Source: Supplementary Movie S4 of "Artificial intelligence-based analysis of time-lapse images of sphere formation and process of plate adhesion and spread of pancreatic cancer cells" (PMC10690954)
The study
The authors culture human pancreatic ductal adenocarcinoma cell lines, five classed as epithelial and three as mesenchymal, in 3D. They film the cells in low-attachment wells, and in separate movies film 7-day spheres moved to normal culture plates, and measure areas with deep-learning image analysis.

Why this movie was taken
It is part of the low-attachment series, for the mesenchymal lines. The line is not named in the frames or caption; it should be PANC-1, KP4 or MIA PaCa-2, but which one is unsure. About 3,000 untreated cells were seeded per round-bottom well of a 96-well low-attachment plate in growth medium. Single panel, greyscale transmitted-light view with no fluorescent marker, 10x objective, one image every 15 min. The printed clock (h:min) runs from 0:00 to 60:45. No scale bar is visible in the supplied frames.

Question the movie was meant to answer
How do the arrangement, overall area, outline and surface of the group of cells behave over about 60 h without attachment to the plate?

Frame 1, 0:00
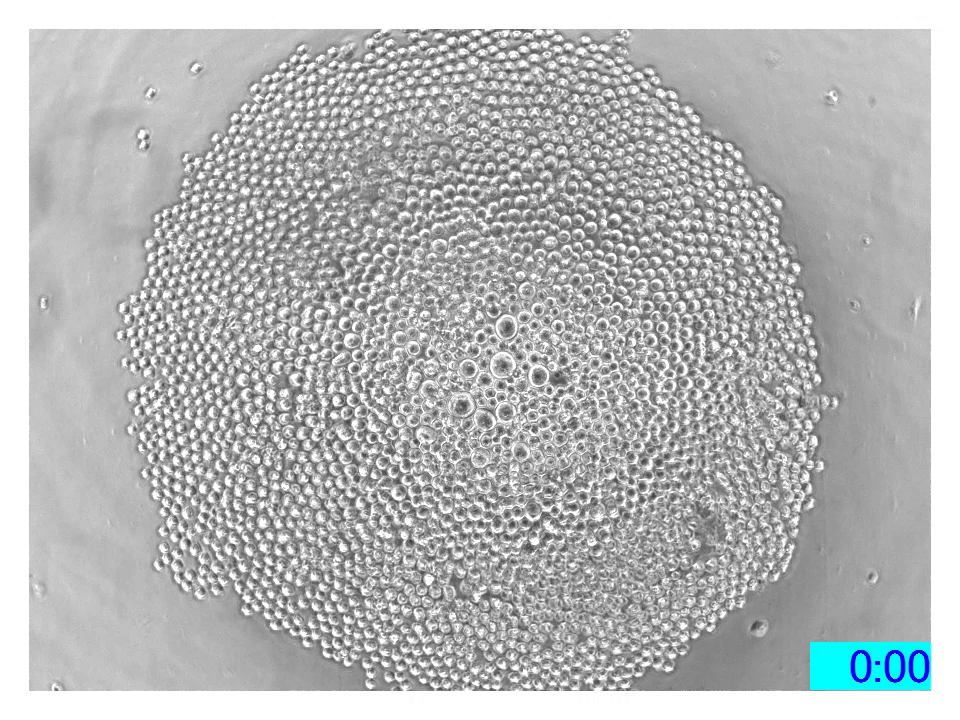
These pancreatic cancer cells have just been brought together by gravity, and little in this frame suggests that they have built a tissue yet. The cells were seeded as a suspension over a coating that gives integrins almost nothing to grip, so they have slid down the curved floor into a broad, roughly circular raft. Nearly every cell is still a separate sphere with its own refractile rim, as expected when cortical tension rounds a cell that cannot spread. Packing is close, nearly hexagonal in places, and the margin is beaded with single cells, with a few strays outside. Some grainy patches may be overlapping cells or debris. Several much larger cells lie near the centre; they may be polyploid or swollen cells that settled at the lowest point.

In other aggregating cells, cadherins and matrix-bound integrins first join neighbours, then actomyosin tension pulls the group into a smaller, smoother body. Mesenchymal carcinoma lines often have little E-cadherin, so they may rely on N-cadherin or matrix, or stay loose. The film therefore tests whether cell–cell cohesion can replace attachment to the plate: a shrinking area and smoothing edge would indicate compaction, whereas persistent beads would indicate weak adhesion. Contact here does not yet prove adhesion.

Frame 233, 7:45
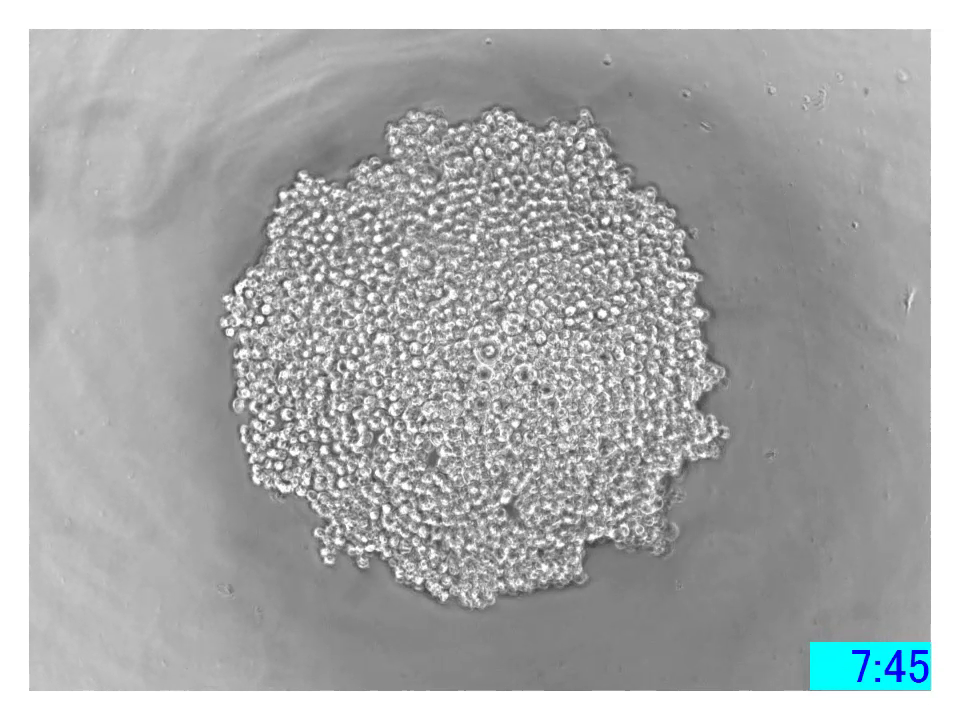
The cells are now pulling together into a cohesive sheet. The raft has lost roughly half its area in under eight hours, shrinking fastest in the first five or so, with no sign of mass shedding, so the cells must be packing tighter and piling up. The near-hexagonal order breaks down, and the large central cells become harder to make out, probably beneath or among their neighbours.

Contraction is uneven. Cells first gather into local clumps, tearing notches in the margin and opening small gaps inside; some gaps later narrow as the whole group draws inward. Sliding down the curved floor may help, but clumps that move as units suggest that cells now hold one another, perhaps through N-cadherin or integrin–matrix links loaded by actomyosin.

Area and outline follow different courses: the edge is most ragged at about 3:00, while clumps are pulling apart locally, then partly evens out as those clumps are drawn in, although it is still rougher at 7:45 than at the start. Individual cells remain rounded, so contacts have probably not yet spread enough to smooth the surface; this is aggregation, not full compaction.

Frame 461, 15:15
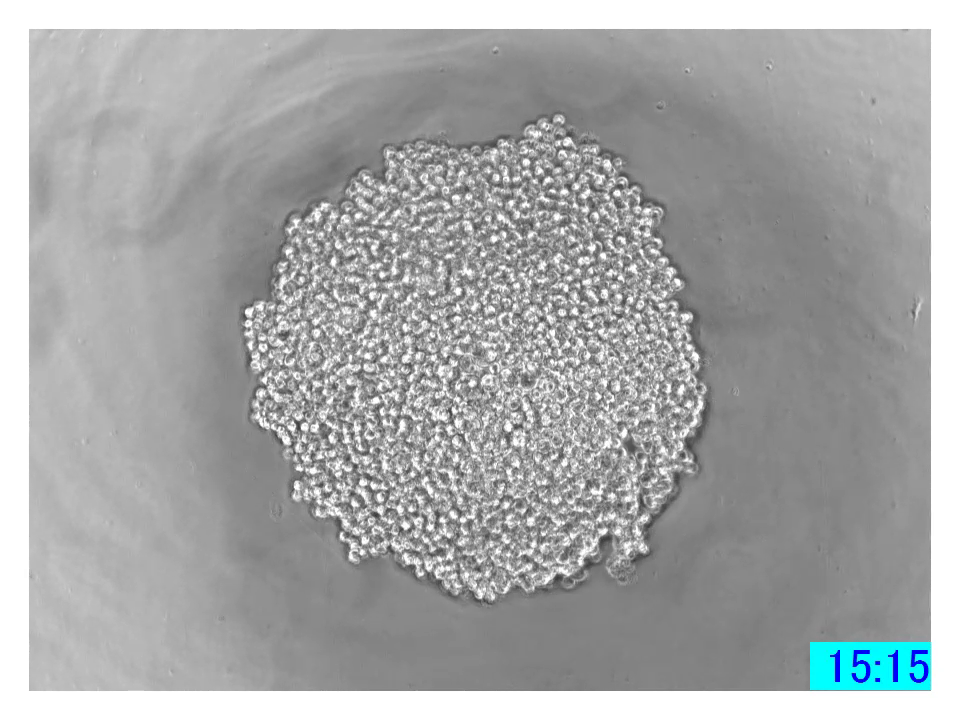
The cells keep drawing together, but inward movement has slowed sharply: the group loses only about a tenth of its area in 7.5 hours, against roughly half before. Easy gains from sliding and closing loose spaces are probably spent, so further shrinkage must come from rearranging or piling up crowded cells, which weak contacts would do slowly.

The cells also repair parts of the rough margin. Clumps jutting from one flank are drawn in by about 11:30, notches elsewhere become shallower and the earlier internal gaps close. A loose grainy cluster, perhaps dying cells, reaches the edge by 10:15. Yet a cleft opens beside a ragged flap after 14:00, suggesting that tension is uneven and adhesion there is weak.

Cells remain round and separately resolved, with a beaded edge, so cohesion persists without full compaction. At least one large central cell stays visible and intact until about 13:45, then is partly covered by smaller cells and is no longer distinct by 15:15. Neighbours therefore probably bury these large cells slowly as the layers pile up.

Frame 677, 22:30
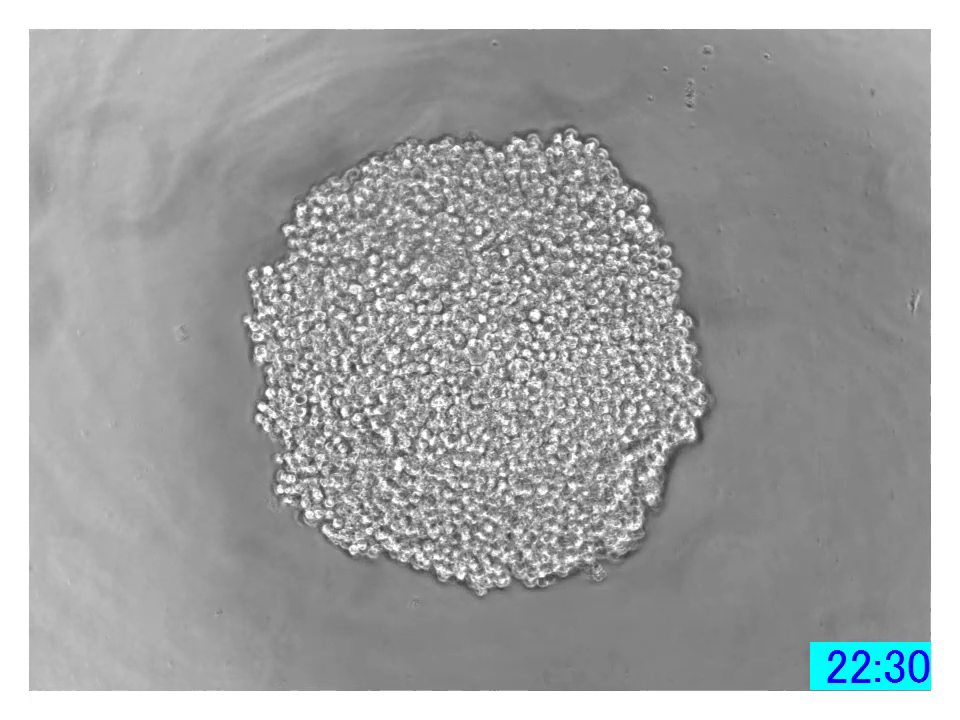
The cell group has almost stopped contracting and is now mostly remodelling its edge. Area changes by only about 1% in seven hours, while projecting clumps settle into the margin and the outline becomes rounder. The internal cleft beside the ragged flap largely closes by 18:00, but the flap then juts outward as a lobe above a new notch and is still prominent at 20:45. Within about half an hour the lobe is mostly drawn back, and the last small tuft is absorbed by 22:30, leaving a shallow dent. The weak adhesion I inferred there was therefore local and reversible: the flap stayed attached and was recovered. The broad notch on the opposite side also narrows.

Smoothing without much shrinkage suggests that edge cells can exchange neighbours and gain contacts, probably under modest cortical tension, while the crowded interior resists further packing. Cell division could also offset slow contraction, but I cannot identify divisions here.

Cells remain round and individually resolved, and the margin is still beaded at single-cell scale. The clump-scale outline is improving, then, but neighbours have not flattened together into a compact surface.

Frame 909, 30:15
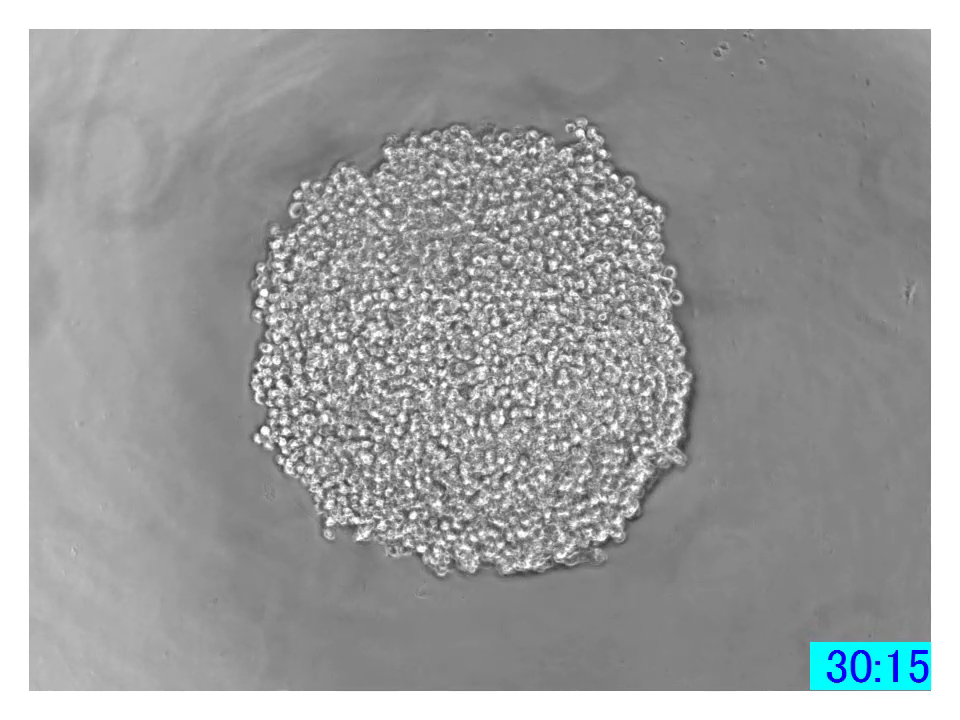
The cell group is still contracting, but only by slow creep: it loses about 3% of its area in nearly eight hours, roughly half of that in the first two. The loss is spread around much of the margin rather than confined to one place. On the flank that bulged beside the old dent, cells sink back and the dent becomes shallower, leaving a smoother arc with a small tuft of cells.

Margin repair is not one-way. The cells fill the notch at the top of the group, yet a stepped indentation forms on the neighbouring shoulder and a few cells protrude as a small knob. The outline as a whole is therefore slightly more irregular at 30:15 than at 22:30. This suggests local pulling and neighbour exchange under weak, uneven tension, rather than a continuous contractile rim; slow division or shifting layers could also reshape the edge.

Cells stay round and individually distinct, even where the outline is smoother. Contacts are evidently strong enough to hold the group together, but probably too weak against each cell's own cortical tension to flatten neighbours into a compact sphere.

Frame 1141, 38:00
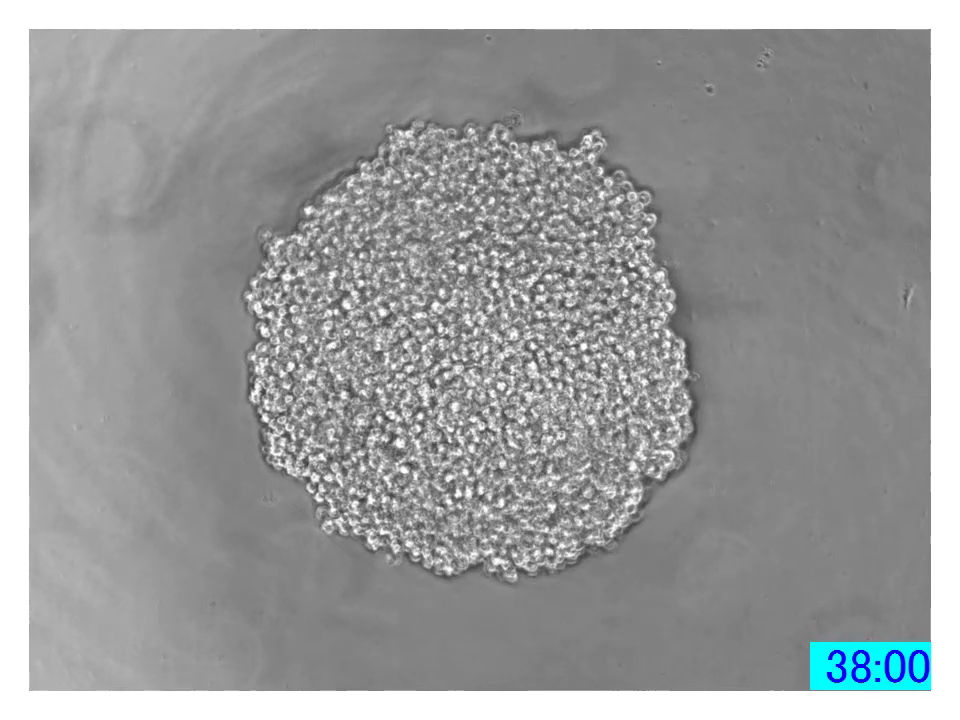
The cell group has stopped shrinking: its area at 38:00 matches that at 30:15 within a few per cent, so the creep I described has run out, at least for now. The pull from contacts and cortical tension is probably balanced by crowding among rounded cells. Slow proliferation could also mask a little contraction, but I can follow no divisions.

The plateau is not a frozen state, because edge cells keep rearranging. The stepped shoulder is largely smoothed within the first few hours, leaving a smaller step farther down that flank. On the opposite lower flank, a small tuft reaches outward around 32:45, then is drawn back into a blunt lobe above a remaining notch. The knob near the top persists throughout, so not every projection is recovered.

Cells remain round and separately resolved, with a beaded margin. Cohesion can therefore hold the group and repair parts of its edge without producing a compact, smooth surface.

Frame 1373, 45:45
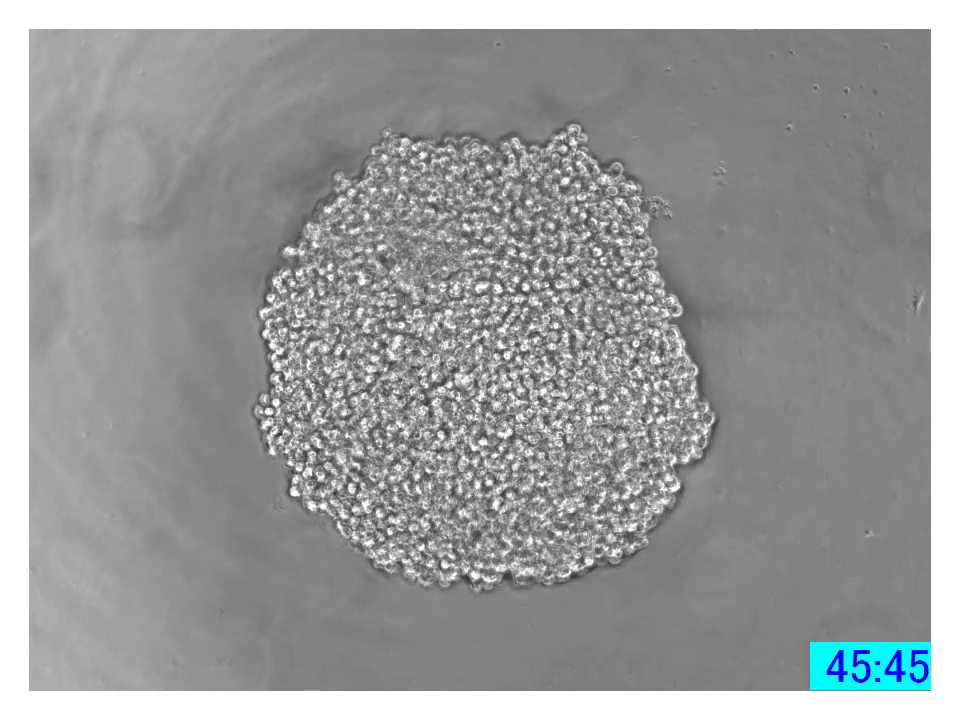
The cell group is still on its plateau, with no clear change in area, but its edge cells are reshaping it from nearly round to more angular. The blunt lobe on the lower flank extends again, sending out a small tuft around 40:30, then broadens into a shoulder that projects beyond the flank by 45:45. The tuft's earlier recovery was therefore only temporary. Below it, cells partly fill the notch and smooth the lower margin, while the flank above becomes straighter and more stepped and the knob near the top remains.

Because the outline changes without net shrinkage, cells are probably shifting position or exchanging neighbours under uneven tension; local division could also push the lobe out, but I cannot identify any.

A raft of small granular bodies, clearly smaller than the cells and perhaps remains of dead ones, drifts down the well from about 43:00 and touches the upper flank by 45:45. The finely grainy patch in the upper interior, visible on and off since about 22:00, is clearer again; it may be overlapping layers or dying cells, but it is not a new onset of death. Elsewhere cells remain round and distinct, so cohesion persists without a tension-bearing surface strong enough to hold a smooth, round outline.

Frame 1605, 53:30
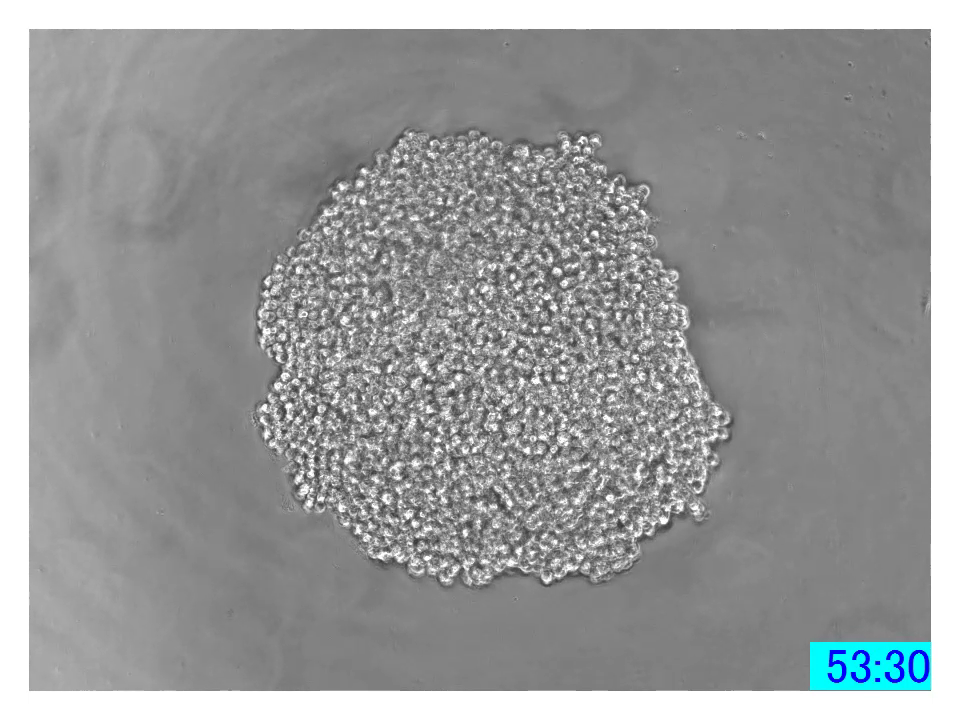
The cell group still holds its area, or at most gains a few per cent, while uneven rearrangement at its edge keeps making it more angular. The lobe on the lower flank remains prominent, drawing out into a point around 49:30–51:00. By 53:30 it has merged with cells below it into a broader shoulder, filling the notch there, so it has become a lasting part of the outline rather than a passing tuft. A new notch opens on the opposite flank late in the interval, and a dip remains beside the persistent top knob.

Repair and roughening are therefore still happening together, as expected if cells can change neighbours but share no strong contractile rim. Slight spreading of the layers or slow division could explain any gain in area; I cannot identify divisions.

The grainy interior patch blurs rather than expanding, so it gives no evidence of growing cell death. Cells remain round and distinct, and after two days contact has still not led to compaction.

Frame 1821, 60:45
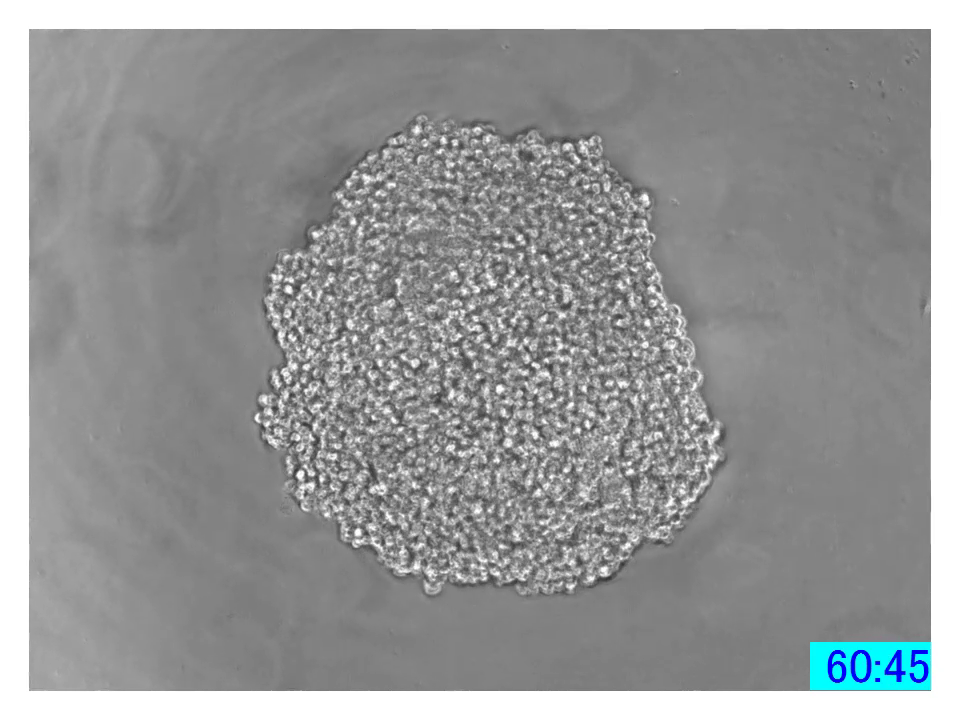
The cell group ends the film still cohesive, still not compacted, and with no clear net change in area. Edge cells quickly draw in the loose tuft on the lower flank, leaving a rounder lower margin by about 57:00, although the lobe above remains as a corner. The adjoining upper flank pulls slightly inward and straightens while the top and bottom extend a little, so the group becomes mildly elongated. Cells partly fill the gap beside the top knob, making it a shoulder. On the opposite side, the newer notch becomes broader and a second step appears above it from about 58:15.

Local pulling and neighbour exchange probably redistribute cells without packing them tighter; hidden division could contribute. The grainy patch remains visible but does not clearly spread.

Over 60 hours, then, cohesion brought these cells together early and repaired parts of their edge. Their persistently round shapes and beaded margin suggest contacts too weak, relative to cortical tension, to form a smooth, compact sphere.

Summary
Without a surface to grip, these pancreatic cancer cells rely on gravity, cell–cell contacts and probably actomyosin tension to gather. At 0:00 they form a broad raft of separate, rounded cells. By 7:45 the raft has lost roughly half its area as cells draw into clumps, opening gaps and notching the margin, most raggedly at about 3:00. Contraction then slows: the gaps close by 15:15, a partly detached flap is mostly drawn back at about 21:00, and area creeps down until about 30:15, to about 44% of its visible starting value. From then on area holds, rising only about 3% by the end, while edge cells keep reshaping the outline. The group is roundest near 22:30, becomes angular by 45:45 and is notched and mildly elongated at 60:45. Cells stay round and distinct throughout. Cohesion is therefore strong enough to hold and repair the group, but probably too weak, relative to each cell's cortical tension, to flatten neighbours into a compact sphere.

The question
The movie answers the question clearly for this well, but only partly for mesenchymal lines in general. Arrangement changes from a loose raft (0:00) to a crowded, cohesive group (15:15). Overall area falls steeply, then slowly to 30:15, and stays nearly level at 45:45 and 60:45; the starting raft slightly overfills the field, so the loss is a minimum. The outline roughens, becomes rounder by 22:30, then turns angular and notched. The surface stays beaded with single cells in every frame, so no smooth sphere forms. Three companion low-attachment movies, whose lines I cannot name, show that gathering can go further: those groups end at roughly 10–22% of their visible starting area with dark, dense centres, whereas this one stays broad and pale. In other work MIA PaCa-2, with undetectable full-length E-cadherin, formed larger, flattened spheroids with loosely apposed cells (PMC9028873), but on agarose it formed compact ones (PMC13205332), so this shape does not identify the line. A top view cannot show thickness, one unnamed line cannot represent three, and mechanism is not tested.

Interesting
First, edge cells repair some defects while others persist: the flap seen at 15:15 is recovered, yet the lower-flank lobe lasts from 45:45 to 60:45. I am confident of this, less so that uneven adhesion or tension causes it. Mosaic labelling, N-cadherin or integrin blockade and myosin inhibition would help separate these causes.

Second, the stable area after 30:15 hides continuing motion: the pattern of cells visible in the interior loses most of its likeness to itself within about two hours. Small focus changes may contribute, but the cells are probably still shifting rather than locked in place. The plateau could be mechanical balance, or division and cell loss offsetting contraction; I am confident of it but cannot choose between these. Nuclear-labelled time-lapse, EdU and side-view imaging for thickness would decide.

Third, several unusually large round bodies lie near the centre at 0:00; at least one stays intact until about 13:45 before smaller cells cover it, and none is obvious by 15:15. They could be polyploid cells, swollen dying cells or even droplets, and are probably buried, though some may shrink or be lost. Their presence is clear; their identity and fate are not. DNA and membrane dyes with a viability marker, followed by confocal or light-sheet imaging, would identify and track them.

